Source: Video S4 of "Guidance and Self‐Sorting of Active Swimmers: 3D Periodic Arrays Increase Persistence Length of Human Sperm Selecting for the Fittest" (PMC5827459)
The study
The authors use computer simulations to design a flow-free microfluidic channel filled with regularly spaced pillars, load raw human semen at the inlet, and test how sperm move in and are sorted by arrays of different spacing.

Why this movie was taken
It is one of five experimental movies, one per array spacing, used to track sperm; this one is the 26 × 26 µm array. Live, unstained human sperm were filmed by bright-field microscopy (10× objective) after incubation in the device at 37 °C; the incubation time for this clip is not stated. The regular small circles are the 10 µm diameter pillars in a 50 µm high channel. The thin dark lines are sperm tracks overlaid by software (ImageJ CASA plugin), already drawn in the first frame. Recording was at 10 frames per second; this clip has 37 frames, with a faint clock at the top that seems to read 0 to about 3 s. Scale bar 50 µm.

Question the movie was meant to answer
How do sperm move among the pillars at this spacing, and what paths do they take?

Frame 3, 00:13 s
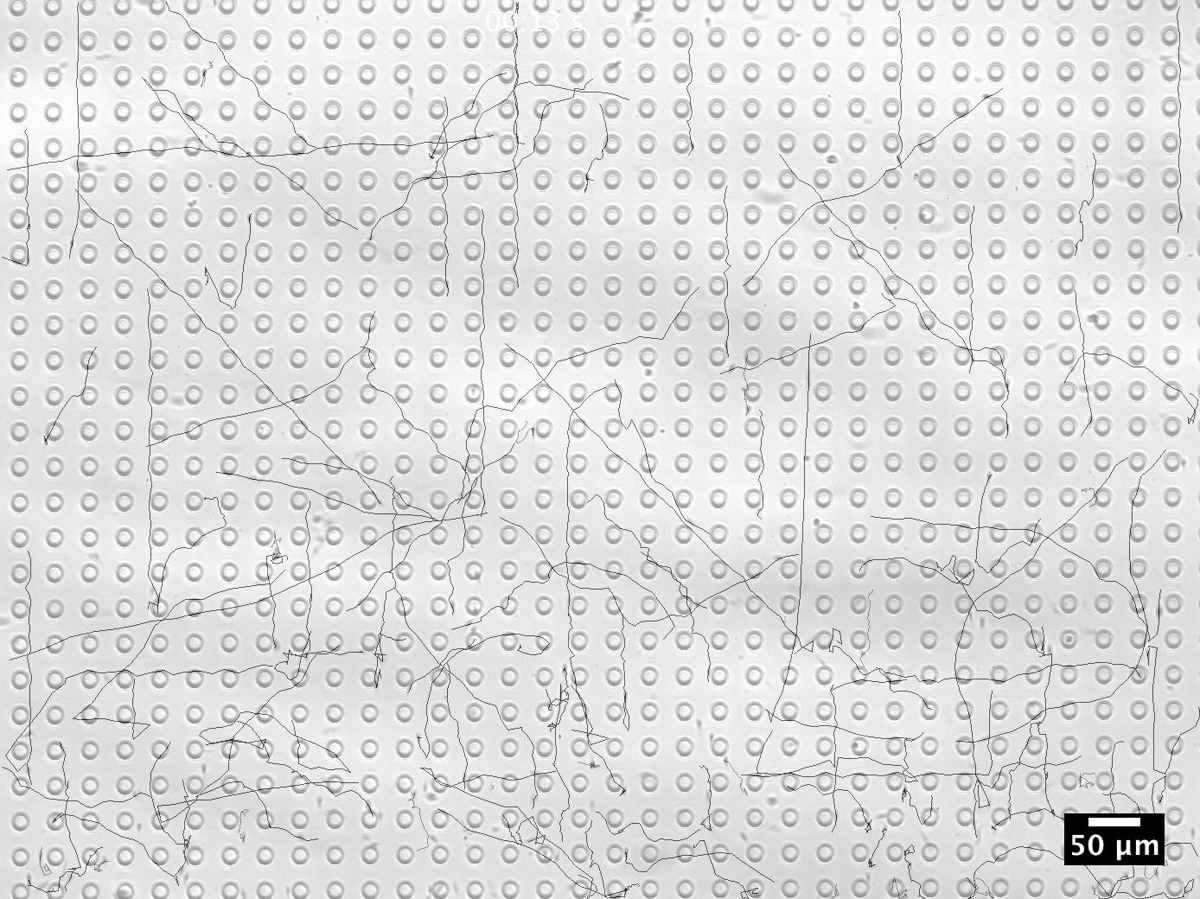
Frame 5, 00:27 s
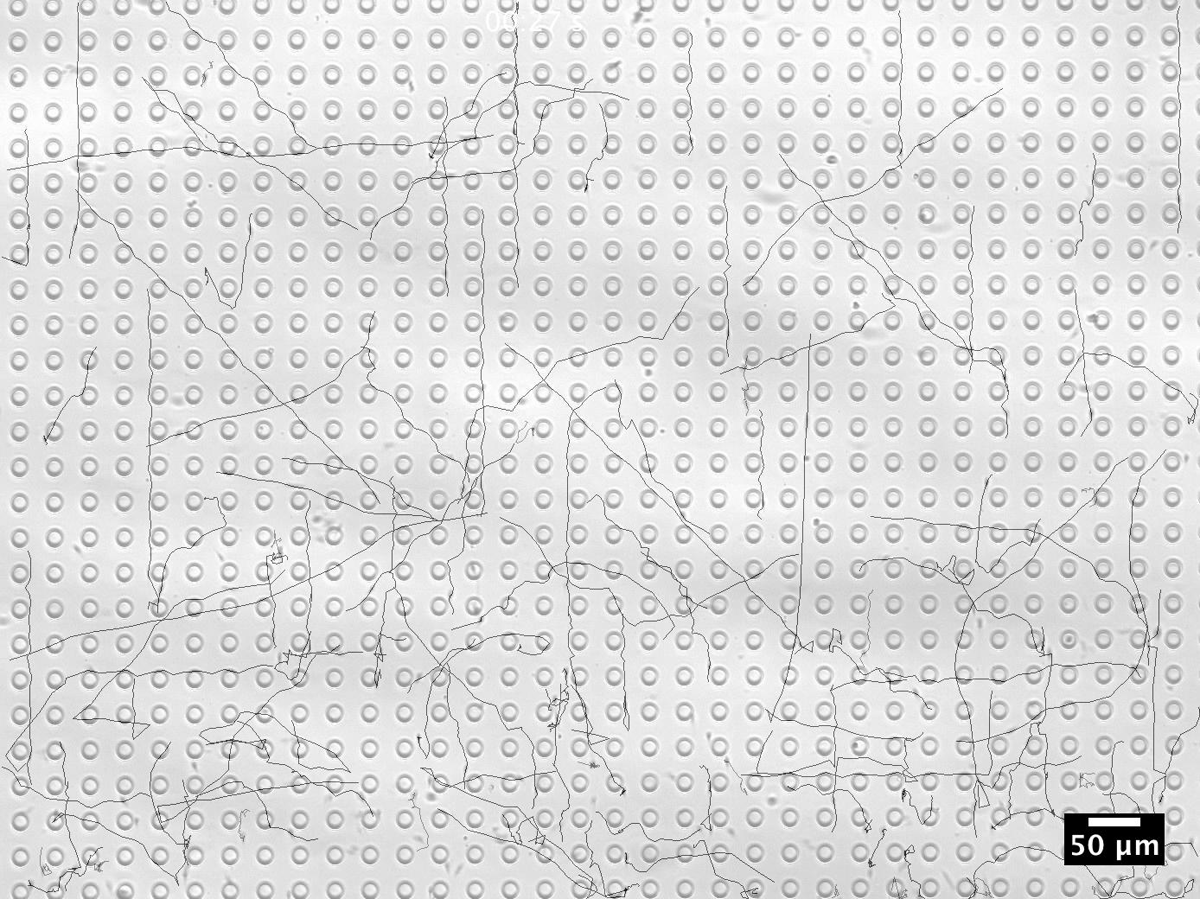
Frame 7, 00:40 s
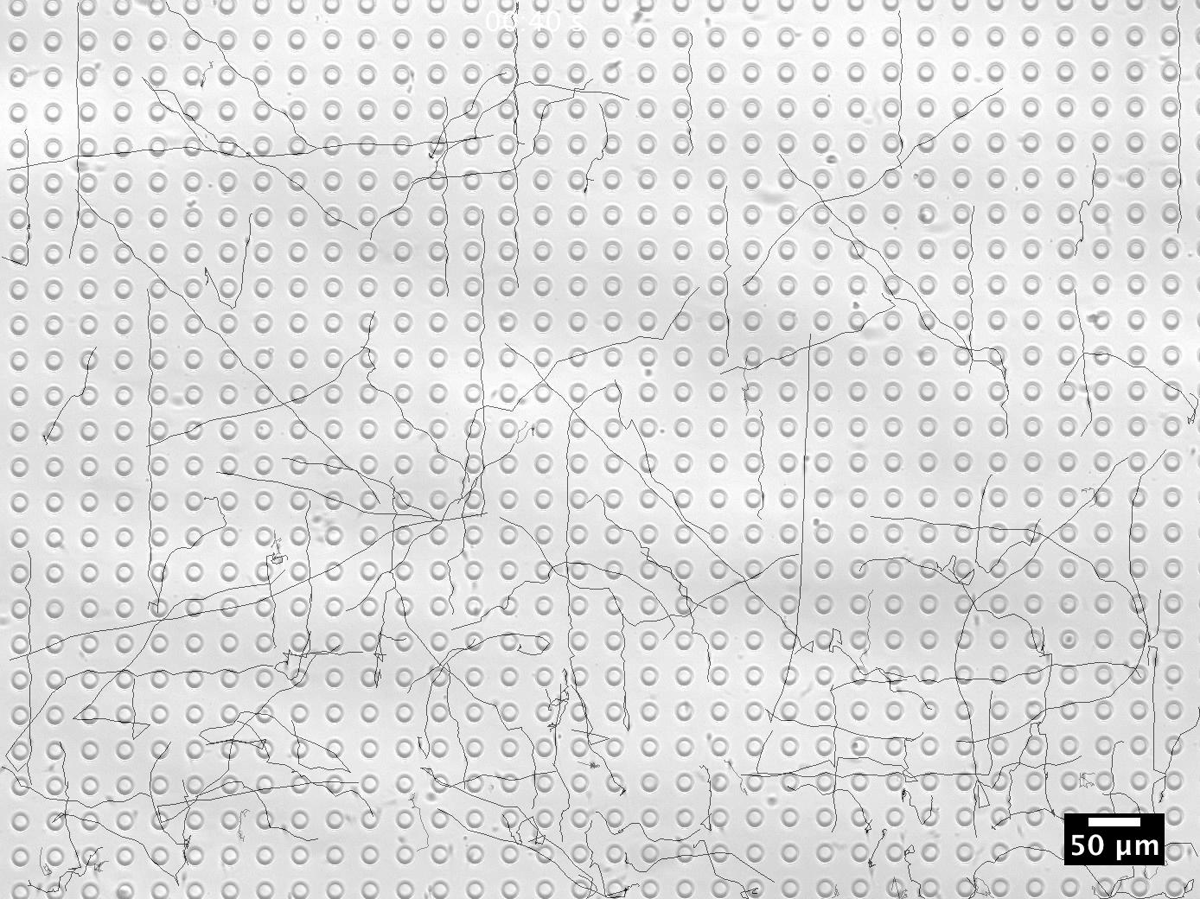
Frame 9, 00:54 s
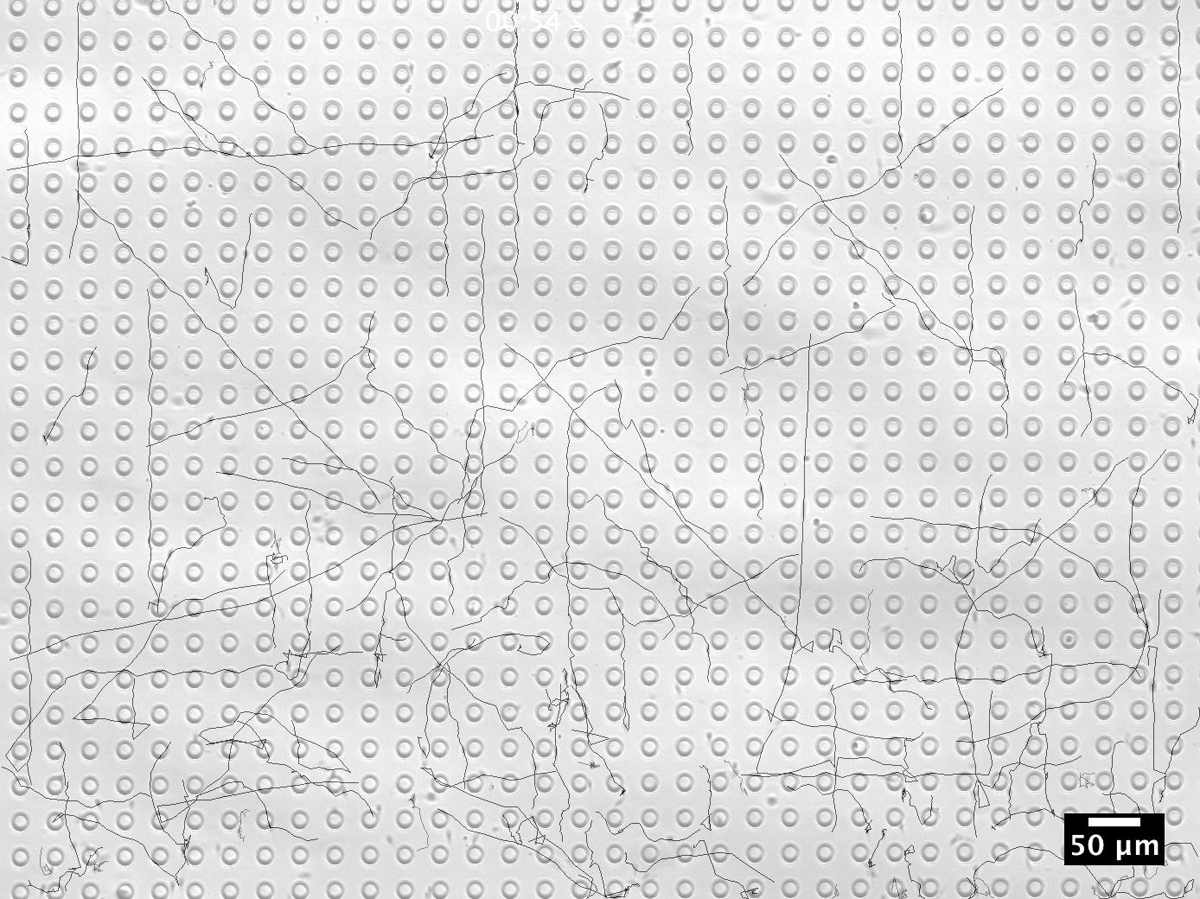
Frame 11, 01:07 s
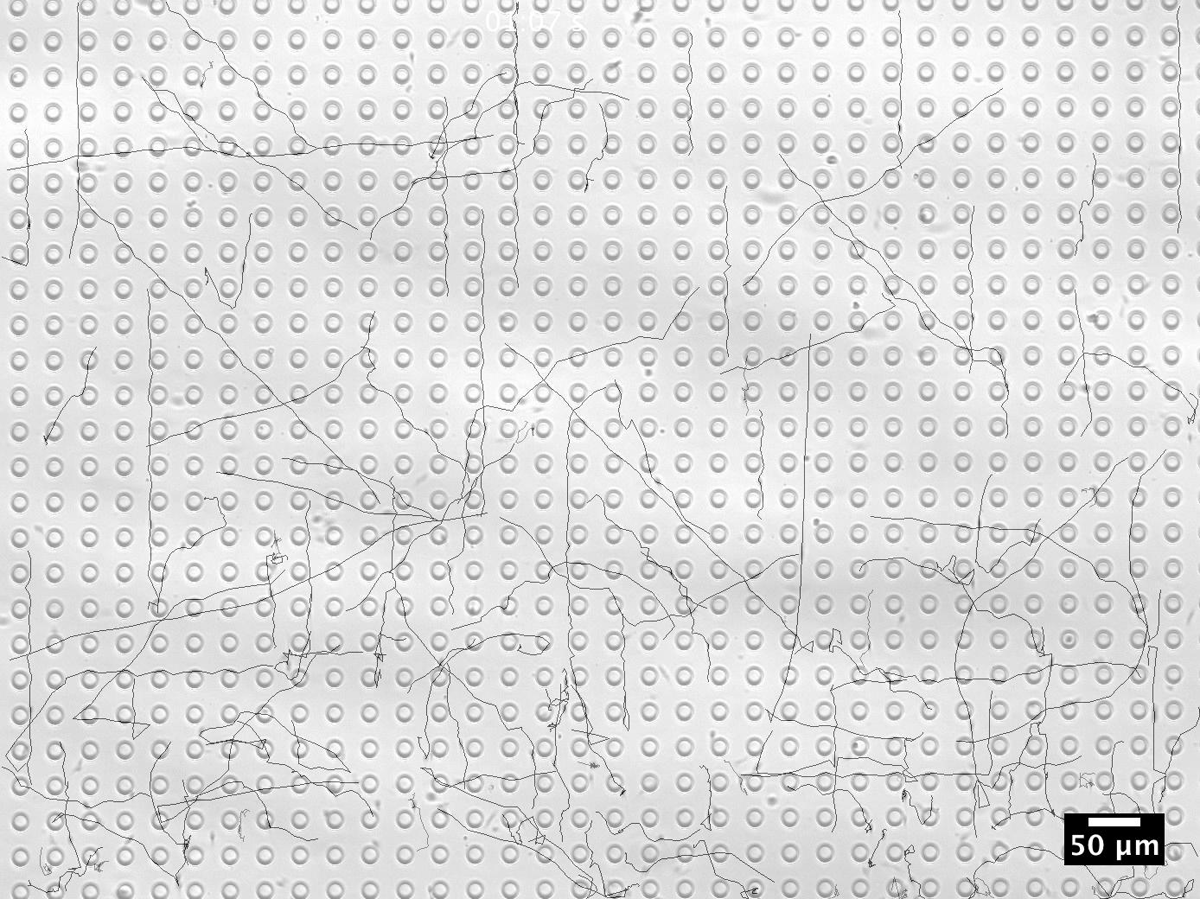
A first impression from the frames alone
Direction of travel is almost completely tied to speed in a channel described as flow-free. The notes count 88 upstream and 6 downstream among cells at 20-60 µm/s, and 3 upstream and 21 downstream above 110 µm/s. A square lattice treats rows and columns alike and cannot itself favour one sense of travel. Rheotaxis of cells near walls plus drift in a weak residual current would explain this, and would mean that part of the apparent geometric sorting is really flow-driven sorting. Entry heading from the inlet could explain why slow cells climb, but not why fast cells come back the other way.

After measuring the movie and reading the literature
Hidden current likely in "flow-free" sperm sorting chip
In one of five movies of a sperm-sorting chip said to need no flow, slow sperm mostly climb while fast ones mostly sweep back, all 34 tracks of faster sperm that changed heading sped up on turning downward, and one tailless object drifts straight down, which together point to a current in that clip.

Sperm near a wall turn to face a current, while sperm away from the wall are carried by it. The first reader proposed both in a channel described as flow-free. The direct tests, tracers and flow reversal, cannot be done on these files, so I re-tracked the movie after subtracting the median frame, which removes the drawn tracks.

The pattern is there. At 30-60 µm/s, 56 of 61 tracks go up; above 110 µm/s, 45 of 60 go down by sign. 'Almost completely tied' is too strong, because most fast tracks run mainly sideways. Slow cells are dark and in focus; fast cells are faint and blurred.

Two kinds of sperm could give such a split, so I asked what a track does when it turns. Of tracks averaging over 60 µm/s, 34 of 34 were slower heading up and faster heading down, by a median of 66 µm/s. The same test on sideways heading gave 10 of 22. Slower tracks did not follow: 18 of 46, by subtraction. The ring of velocities is displaced downward by about 44 µm/s and not sideways. One large, dark object without a visible tail travels straight down at about 113 µm/s. It may be a round cell acting as a tracer, but it is a single object. A current in this clip is the explanation I find that covers these results.

It does not generalise. Of four other experimental movies, one (22x22 lattice) shows a faint version, about 7 µm/s. Three show none: 206 of 209 tracks go up, there is no fast downstream class, and in the 30x26 movie upward cells are fast. The within-track slope in one of these is slightly opposite. An upward bias therefore arises without a measurable current, and entry from the inlet may explain much of it here too. Rheotaxis is plausible: a plain-slit estimate gives about 3.5-9 per s shear, within the range tested for human sperm. It was not separated from entry heading, and wall distance was not measured.

The paper does not report it in the text and figures I opened. Methods mention oil against evaporation, and the speed plots carry no direction. Rheotaxis and level-driven flow are both well known, and a later device uses a level difference on purpose. What remains is a caution about one clip: its speeds probably mix swimming with drift. Whether the current lasted through incubation, or changed which sperm were collected, is untested. Killed sperm or beads, with reservoirs levelled and then sealed, would settle it.

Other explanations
1) Entry heading from the inlet (0.06 for the whole pattern; about 0.5 as a major part of the upward bias). For: dense side at the bottom, and s001, s004, s006 are nearly all upward (206 of 209 tracks) with no fast downstream class. Against: does not explain 34 of 34 or the drifting object.
2) Two motility classes, slow and fast (0.03 alone). For: darkness-speed rho -0.74; no same-track effect in the slow class. Against: fast tracks change speed with vertical heading only.
3) Tracking or overlay artefact (0.02). For: crowded bottom, possible mis-links. Against: overlay subtracted; at y<700 the 20-60 µm/s tracks within 45° of vertical are 25 up/1 down; visible in the time-coloured projection; sideways control null.
4) Stage or image drift (below 0.01): zero registered shift.
5) The round object sediments along a tilted channel: not excluded for that object, cannot give 34 of 34.
6) Chemical or thermal gradient, or speed change with height in the channel (0.02): could bias heading; would have to alter speed by vertical heading only. No test run.

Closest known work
Nearest: PMC4031982 (Kantsler 2014, eLife; opened, passages). Human and bull sperm near walls swim upstream at 0.2-9 per s shear and are advected when flow is too strong. Same physics; imposed flow, no pillars.
PMC13723625 (Hyakutake 2026; opened, passages). A reservoir level difference is deliberately used to drive flow from collection to semen side so sperm climb; it cites the source paper as a pillar device, and no passage returned attributes flow to it.
Abstracts only: PMC4804285 (passive human sperm rheotaxis), PMC8443654 (rheotaxis sorter), PMC9135748 and PMC6668461 (droplets, E. coli).
Left as new: only that one published clip of this device carries signs of an unreported current. None of four searches (28, 29, 33, 37) returned such a report.

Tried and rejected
Fixed-threshold searches for large round objects found nothing in any movie, including the visible one; they failed their positive control and are not evidence of absence. Ranking by area times darkness recovered that object first in the main movie; top entries in the other movies are sperm-sized, two in s003 moving down, so they give no tracer. The 60 µm/s cutoff was set in a check, before the looser runs; at 90 µm/s it is 21 of 21, at 15 it is 52 of 80 and the slow tracks alone do not follow (18 of 46). Pillar weaving may hide the effect in them; not tested. Circle fit to the dark half did not converge. Ring radius 132 µm/s is high for swimming and may include advection or timing error; not interpreted.

